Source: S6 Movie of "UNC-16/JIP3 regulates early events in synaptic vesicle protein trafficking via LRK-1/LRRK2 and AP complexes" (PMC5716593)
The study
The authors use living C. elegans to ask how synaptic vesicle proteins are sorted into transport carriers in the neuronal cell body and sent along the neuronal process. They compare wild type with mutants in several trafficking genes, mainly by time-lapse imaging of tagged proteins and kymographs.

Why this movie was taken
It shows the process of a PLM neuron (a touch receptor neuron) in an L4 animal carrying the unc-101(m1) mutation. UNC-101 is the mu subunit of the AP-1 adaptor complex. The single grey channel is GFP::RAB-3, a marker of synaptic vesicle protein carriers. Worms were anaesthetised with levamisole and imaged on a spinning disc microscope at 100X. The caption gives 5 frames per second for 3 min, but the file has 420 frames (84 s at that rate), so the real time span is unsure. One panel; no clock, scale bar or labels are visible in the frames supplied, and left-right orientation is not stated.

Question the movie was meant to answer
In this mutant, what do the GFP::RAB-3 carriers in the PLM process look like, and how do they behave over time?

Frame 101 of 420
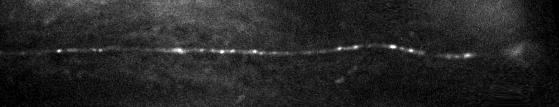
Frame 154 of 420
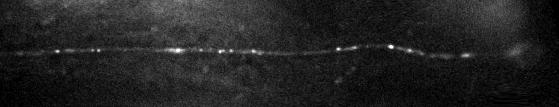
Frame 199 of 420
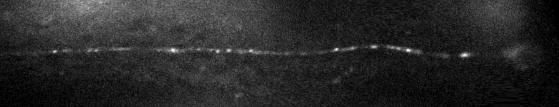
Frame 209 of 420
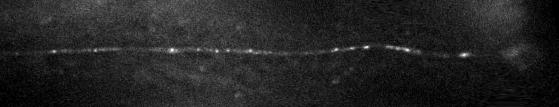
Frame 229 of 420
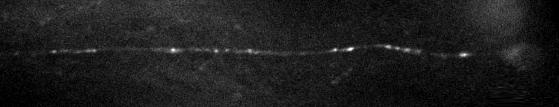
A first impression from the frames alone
One elongated RAB-3 carrier passes several parked membranes without dislodging them or being captured. Frames: a band about five times as long as a parked punctum merges with occupied sites one after another and re-emerges outward of each. The parked membranes stay behind as compact spots. Established: worm axons hold several overlapping microtubules, and synaptic vesicle carriers often pause at microtubule ends. Inference: in such a thin neurite a long carrier should be easily obstructed, so it probably uses another microtubule or has motors along its length that bridge a blocked stretch. Neither the background nor the frames explain how it passes or why it is not captured.

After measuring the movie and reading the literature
Long synaptic cargo glides past parked cargo
In one worm touch neuron lacking normal AP-1, one very long packet of synaptic vesicle membrane travels outward past seven of seven scored parked packets, slowing in one crowded stretch but not stopping for long or carrying any of them away.

What could not be tested comes first: nothing in these one-colour movies marks microtubules, motors or exchanged membrane, so how the carrier gets by is untested. What follows is one long carrier in one animal.

Axons are narrow, and worm touch neurons are dotted with membranes that have stopped moving. In this AP-1 (unc-101) mutant, one long GFP::RAB-3 carrier crosses seven of seven scored parked positions. The kymograph shows a single unbroken band from frame 1 to about frame 285, about 20 px long, three to five times most parked spots, moving about 1.04 px per frame. Every parked spot remains.

It is not an untroubled passage. Speed falls by about a third, to 0.78 px per frame, in the crowded stretch at x 190-245. Near x 203 the local speed, 0.58, resembles a synthetic 10-frame stall, so a short pause there is possible; a stall of 15 frames or more is unlikely. The spot at x 60 is about a third brighter afterwards, and several bright spots are clipped, so small transfers of membrane are not excluded.

Does length help or hinder? In the same axon a compact carrier stays for about 120 and 100 frames at two occupied places and ends at a third, whose signal rises by half. But a second broad band seems to come to rest near x 325, and a thin small carrier crosses two of the sites that the long one crosses. The movie therefore does not show that long carriers should be obstructed, nor that they are favoured. By eye, long bands also cross parked sites in the unc-16 movie and in unc-101 motor neurons (2 of 3 movies opened); the wild-type movie has no such long band, and its small carriers cross parked sites too.

The likeliest account, inferred, is that parked membranes block only some tracks and that the carrier uses others or pulls with several motors. A review I opened, PMC6823667, already lists both. Worm vesicle precursors are known to move to neighbouring microtubules after a pause. A 2016 paper titled 'Cargos slow down when crossing stationary organelles' could not be opened and may cover the slowdown.

The source paper reports the long carriers and their lengths (Fig 5d,e, S3d Fig) and plots a crossing in Fig 2a, but measures only away from stationary particles; no passage that I found discusses passing. What is left is one well-measured example of a known kind.

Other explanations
1) Relay, band stops and another membrane leaves: about 5% in this movie; both edges move on with one slope and length. 2) Small exchange at sites: about 15%; not excluded given spot 60 and the clipped spots; needs photoactivation. 3) A train of small vesicles instead of one tube: about 20% as a description of the object, overlapping with the others; constant length over more than 250 frames argues for one body. 4) Band in a neighbouring process: about 5%; it follows the axon's course. 5) Carried on a sliding microtubule: about 5%, untested. 6) Drift or splice artefact: excluded, parked spots move about 14 px, the band about 300.

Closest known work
Nearest opened: PMC6823667 (review, passages read): stalled cargo can impede moving cargo; multiple motors, track switching and neighbouring microtubules let cargo get by. Same principle and same two proposed mechanisms. Left as new: only this example, one elongated RAB-3 carrier in an AP-1 mutant followed past seven parked sites. PMC7873188 (passages read): C. elegans synaptic vesicle precursors pause at microtubule ends until they reach a neighbouring microtubule; same system, not long carriers. PMC11081264 (passages read): confirms longer carriers in unc-101, again measured away from stationary particles. Not readable: Che, Chowdary, Cui 2016, PMC4695265, title 'Cargos slow down when crossing stationary organelles' seen in reference lists; by title it may already cover the passing and slowing. Sood et al. 2018 and Yogev et al. 2016 known only through citations.

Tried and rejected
Dips of added signal on parked spots first looked like thinning at obstacles; rejected at 180, 234 and 257 because of clipped pixels. Lateral track offset: not interpretable. First edge tracker jumped at parked spots and the first path search wandered and failed; replaced by per-column fits and a constrained path tested with synthetic stalls. The second broad band could not be measured cleanly and is reported only as seen by eye. Pass/pause scoring of all carriers in the other movies was not done.

